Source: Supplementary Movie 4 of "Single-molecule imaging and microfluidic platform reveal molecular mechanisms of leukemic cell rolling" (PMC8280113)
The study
The authors flow human leukemic progenitor cells (KG1a line) through a microfluidic chamber coated with recombinant human E-selectin, and use fluorescence imaging to study selectin ligands on the cells as they roll. Rolling cells form thin membrane extensions: tethers, which are attached to the E-selectin surface, and slings.

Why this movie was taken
It is part of the single-molecule imaging of the selectin ligand PSGL-1 on a tether of an untreated live KG1a cell. For such recordings the authors chose tethers held to the surface at more than one point, so that they stay in focus. PSGL-1 is immunolabelled with an Alexa-Fluor-555-conjugated antibody (clone KPL-1); this is the only signal, shown in a blue colour scale. Single panel, wide-field epi-fluorescence, shear stress 2 dyne cm-2 (0.2 Pa). Exposure is 30 ms per frame; the frame interval and flow direction in the image are not stated, and no clock is printed. Scale bar 10 µm.

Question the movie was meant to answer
How is PSGL-1 signal arranged along the tether, and does that arrangement change over time?

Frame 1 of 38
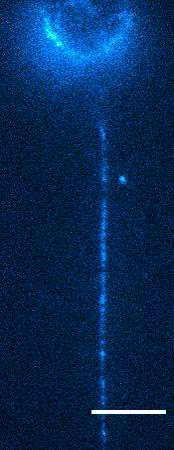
A rolling KG1a cell is held back by a long membrane tether, a thin tube drawn out when flow pushes the cell on while PSGL-1 and other ligands on the tube stay bound to E-selectin. In leukocytes, PSGL-1 sits largely on microvilli, and pulling can separate the microvillus membrane from its actin core and stretch it into a tether. Tethers share the load and so help the cell keep rolling under shear. The antibody reports where PSGL-1 lies, not which molecules are bound to E-selectin. The question is whether PSGL-1 stays in fixed clusters on the stretched membrane or moves along it.

The cell body shows as a PSGL-1-labelled rim with a brighter patch on one flank, suggesting uneven surface distribution. A straight tether more than 40 µm long runs from it and leaves the field, so it is under tension; the cell is presumably downstream. PSGL-1 forms a discontinuous line of spots and short streaks, more continuous in the middle and sparser far from the cell. Near the cell the signal fades, probably because the tether climbs out of focus to the cell body. One spot beside the tether is probably shed membrane or antibody on the substrate. One frame cannot show whether the spots are mobile or where the anchors are.

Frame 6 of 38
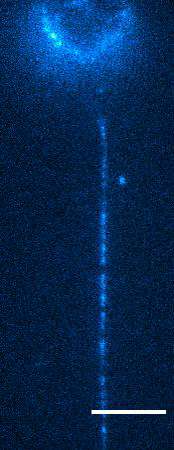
The tether holds the cell almost still against the flow: its lower rim advances by no more than about 0.5 µm and the PSGL-1-rich flank keeps its place, so there is no clear rolling over this interval. The tether's PSGL-1 pattern as a whole creeps cellward by only about 0.2 µm, close to the limit of what can be resolved.

Against this nearly still background, PSGL-1 rearranges locally. In the far half, two spots about 1.5 µm apart give way to one near the cellward position, so PSGL-1 either moved about 1 µm and merged with its neighbour, or one spot faded as the other brightened. A bright spot nearer the middle barely moves. Between them a separate patch becomes distinct, and a gap opens on the cellward side of the middle spot.

The local change is larger than the common creep, and the substrate spot stays put, so neither stage drift nor sliding of the tube explains it. It fits PSGL-1 molecules or small groups moving separately in membrane freed from actin, probably by diffusion, though bleaching or noise could contribute. Near the cell, a faint patch lasting several frames may mark PSGL-1 on the rising, defocused tether.

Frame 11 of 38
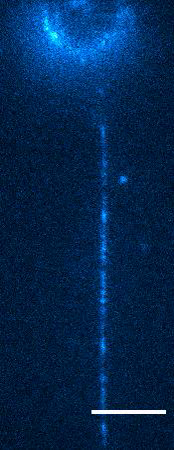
The tether keeps the cell restrained, and PSGL-1 along it creeps cellward together by about 0.2–0.4 µm. Spots and gaps at both ends of the tube take part while the spot on the substrate stays put, so the membrane is probably being drawn very slowly toward the cell. The cell itself advances only about 0.1–0.3 µm, with its PSGL-1-rich flank almost in place, so nothing suggests that the load on the tube has changed.

On top of this common creep, PSGL-1 changes locally. The bright spot in the far half does not advance with its neighbours, perhaps because E-selectin holds it. PSGL-1 just cellward of that spot fades into a weak streak, a spot in the cellward half stands out more, and the gap in the middle stretch persists. Local diffusion between longer-lived clusters would fit; bleaching of a few dyes could also explain the fading.

The faint patch above the tether's sharp end stays put, which suits an intact, rising connection to the cell but does not prove one.

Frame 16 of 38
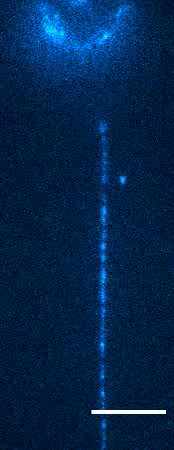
The cell creeps about 0.5–0.8 µm away from the anchored tether. Its lower rim recedes gradually and the PSGL-1-rich flank shifts the same way, so the cell is slowly advancing or turning under restraint rather than breaking free.

PSGL-1 on the tether follows part of the way, and largely as one piece: spots and gaps in both halves move cellward by about 0.2–0.3 µm, mostly in a single step early in the interval, and then nearly stop. Diffusion would scatter spots both ways, so this shared start and stop probably reflects a slight pull on the whole tube, resisted by anchors that are not visible here. The bright spot in the far half moves least after that step, perhaps held by E-selectin. In the cellward half, a streak separates more clearly into two spots.

PSGL-1 also brightens where the tether leaves focus, probably near its last surface contact. The faint patch nearer the cell has vanished, by bleaching or defocus, so the join between this tether and the cell can no longer be seen. The cell's slow motion is still consistent with one, though other tethers could be holding it.

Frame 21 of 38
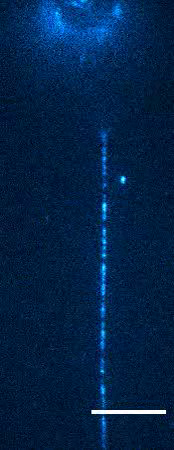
The cell keeps creeping away from the anchored tether, its rim receding by about 1.5–2 µm, and the tube is drawn after it. PSGL-1 clusters and gaps along the whole visible stretch shift cellward by nearly the same amount, about 0.5–0.6 µm, roughly twice as far as in the previous interval. Because the substrate spot stays put, this is not stage drift, and because the shift is so uniform, membrane is sliding toward the cell with little stretching of the part in focus.

One place departs from this. In the far half the long-held bright spot barely advances and fades, while a neighbour about 1.5 µm nearer the cell brightens. Both are visible together for several frames, so PSGL-1 was redistributed or dyes bleached between them; the held spot did not jump.

As the rim recedes, a faint PSGL-1 patch is left in place below the cell, about 3 µm off the tether's line, possibly a second attachment.

The tether and substrate spot sharpen, so the added beading partly reflects focus nearer the surface. The visible cellward end recedes about 1 µm, so the spot there probably marked a focus limit rather than a fixed contact.

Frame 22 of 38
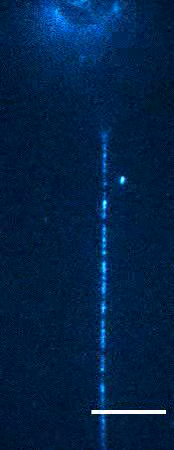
The cell takes a small step downstream and the tether's membrane follows. In this single step the rim and PSGL-1-rich flank move about 0.3–0.6 µm away from the tether, although the rim's blur makes that distance approximate. Along the tether, every cluster and gap shifts toward the cell by about 0.2–0.3 µm, slightly more near the cell than far from it, and the substrate spot does not follow.

This is the largest single-frame movement of the tube so far. Its shared direction and size show a pull on the whole tube rather than diffusion, which would scatter spots both ways. The small fall-off with distance could mean slight stretching or friction at anchors farther out. Any extra advance of the cell over the tube is within the uncertainty of this one step, so lengthening cannot be claimed from it alone.

The overall order of the clusters survives. Some continuous signal in the middle resolves into separate patches, perhaps through local PSGL-1 redistribution, though noise could contribute.

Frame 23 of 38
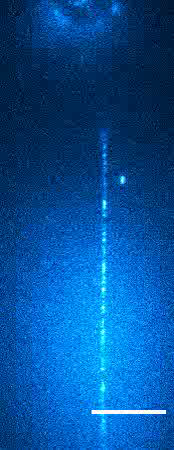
Another PSGL-1-labelled cell is probably passing above the far half of the tether, carried in the flow well out of focus. A broad glow more than 20 µm across appears there within one frame, while the region around the restrained cell stays dark. Wide-field imaging would collect such a cell's light as featureless haze, although a stray-light change cannot be excluded from one frame. The glow spreads far beyond the thin tube, so the brighter tether there does not mean that it gained PSGL-1.

Beneath the haze, the PSGL-1 clusters keep their order and stay within about 0.2 µm of their previous positions, including the two far-half spots and the gap between them. The tether therefore shows no detectable sliding or deflection in this step. The tethered cell also hardly moves, its flank patches staying almost in place, so the previous advance was not sustained. The tube remains straight, consistent with continued tension.

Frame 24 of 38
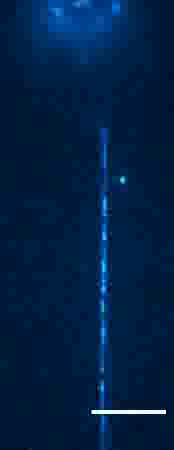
The source of the haze has gone within one frame, and the restrained cell and its tether show no detectable response. Such a brief, broad glow fits the earlier reading of an out-of-focus labelled cell carried past in the flow, since a cell rolling on E-selectin would probably linger. A momentary stray-light change remains possible.

With the glow removed, the far half of the tether looks dimmer, but this does not mean that PSGL-1 left it. The two far-half PSGL-1 spots, the gap between them and the cluster nearest the cell keep their positions within about 0.2 µm. The tube stays straight and its visible cellward end does not recede, so tension and anchorage probably persist. The cell's flank patches also stay almost in place, extending its pause. Coarse compression in this frame blurs the finer beading, so apparent merging of small PSGL-1 spots should not be taken as redistribution.

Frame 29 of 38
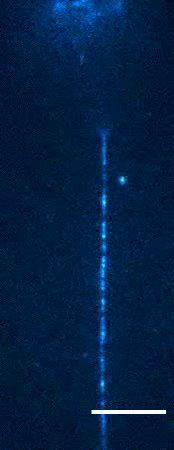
The cell resumes its advance, and the tether is drawn after it while still holding. The cell's PSGL-1-rich flank patches withdraw by about 0.7–1 µm and dim, ending the pause. The beading is distinct again, and clusters and gaps along the whole visible tube creep gradually cellward together by about 0.3–0.5 µm, slightly more near the cell, while the substrate spot stays put. One cluster between the ends also changes shape: it lengthens by perhaps 1 µm and the gap on its cellward side partly fills. A weak pull on the whole membrane plus local PSGL-1 diffusion would fit, though focus and compression limit such small measurements.

The tether's visible cellward end holds its place but flares, probably where the tube rises out of focus. The faint PSGL-1 patch below the cell, about 3 µm off the tether's line, keeps its position as the cell withdraws. It is therefore tied to the surface rather than carried with the cell body, either as the anchored end of a second membrane extension or as deposited material.

Late in the interval a weak spot appears beside the far half, possibly antibody or shed membrane landing on the surface.

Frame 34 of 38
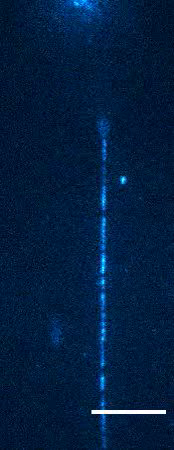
The cell advances under restraint, withdrawing gradually by roughly 1–2 µm until only a narrow PSGL-1-rich patch remains in view. The faint patch below it stays in place and then disappears within the first few steps while the substrate spot stays sharp. Because it never moved with the cell, it was probably surface-bound or an anchored piece of membrane that bleached or let go.

The tether stays straight, and its PSGL-1 pattern continues to slide cellward as one piece, by about 0.35–0.5 µm at all positions, keeping its overall order. Local changes sit on top of this: the cluster nearest the cell spreads into a streak and its cellward gap partly fills, and a far-half cluster breaks into smaller spots. Slow drawing of the whole membrane plus local PSGL-1 diffusion remains a good fit. The rounder haze at the cellward end fits a tube rising farther out of focus.

A small labelled particle, probably shed membrane or an antibody aggregate, passes beside the far half in the cellward direction, by about 2.5 and then 4 µm per frame. This supports flow toward the cell, placing it downstream of its anchors. The weak spot nearby stays put, so it is probably surface-bound.

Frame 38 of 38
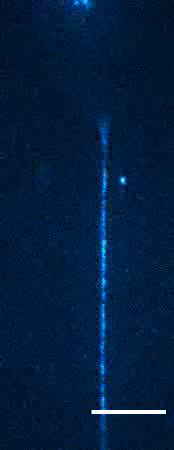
The tether's membrane creeps toward the cell and then slides abruptly in the last step. Up to frame 37 most PSGL-1 clusters and gaps move cellward by about 0.5 µm, while the bright far-half spot lags, moving no more than about 0.2 µm, so the far part seems to be held as the rest is pulled. Then the entire visible pattern, from the cellward end to the far half, jumps by about 1.6 µm. Both surface-bound spots stay put, so this is not stage drift.

Such a shared jump is too coordinated for diffusion. If no frames are missing here, an E-selectin bond probably gave way, letting tension pull membrane and PSGL-1 downstream until other anchors took the load. Because all visible parts moved equally, the anchor that yielded was probably at or beyond the far end of this stretch; no bond is visible. The cell's blurred edge shrinks back by about 1 µm in the same step, consistent with a matching advance, though it lies too near the field edge to be sure.

PSGL-1 also looks more continuous along the middle, suggesting local redistribution, though compression blurs fine beading. Its clusters are neither permanent nor fixed: they can hold, spread and be carried along the tube.

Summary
Flow pushes a KG1a cell downstream while a straight membrane tether, longer than 40 µm and presumably bound to E-selectin, holds it back. PSGL-1 lies along the tube as spots, streaks and gaps. The cell is nearly still at first (about 0.5 µm by frame 6), creeps faster from about frame 16, pauses in frames 23–24 and then withdraws until only its edge remains at frame 38. Its total advance is roughly 6–7 µm.

PSGL-1 follows in the same direction. Nearly the whole visible pattern slides cellward together: about 1.3 µm by frame 21, a 0.3 µm step at frame 22, about 3 µm by frame 37, then 1.6 µm in one step at frame 38. Surface-bound spots stay put, excluding stage drift. The frame interval is unknown, so speeds cannot be given.

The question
This movie answers the question partly. PSGL-1 is arranged discontinuously, as discrete clusters and short streaks separated by gaps, clearest in frames 16–29. The arrangement changes in two ways. The pattern as a whole is carried toward the cell, with its order largely kept. On top of that, single features change: two far-half spots give way to one by frame 6, one bright spot lags its neighbours and fades by frame 21 as another brightens, and clusters spread or fragment by frame 34. Clusters are therefore semi-stable and mobile.

Focus, bleaching and compression also alter brightness and fine beading. The movie cannot show which PSGL-1 is bound to E-selectin. The authors' supplement describes single PSGL-1 motion on tethers as random diffusion; here a shared slide adds to any diffusion.

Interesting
First, slow creep followed by the frame 38 jump suggests stick-slip at an anchor at or beyond the far end of the view. The movement is clear, but bond rupture is a guess, and missing frames cannot be excluded. In neutrophils, tether breaking makes the cell jump forward [PMC4928115]. Faster imaging at different E-selectin densities would test it.

Second, by frame 22 the cell has advanced about two to three times as far as PSGL-1 on the tube. The in-focus stretch slides almost uniformly, so lengthening probably lies in the unseen part near the cell, by thinning or by membrane fed in from the cell, provided this tether still joins it. A membrane dye, bleached marks and imaging in depth would separate these.

Third, the clusters keep their order as they slide, as they also do on a sling in Supplementary Movie 5. They may be remnants of microvilli, an idea raised for grape-like structures on neutrophil tethers [PMC4928115]. Crosslinking by bivalent antibody, or membrane beading, could look similar; confidence is low. Monovalent Fab, a membrane dye and following microvilli as a tether forms would distinguish them.

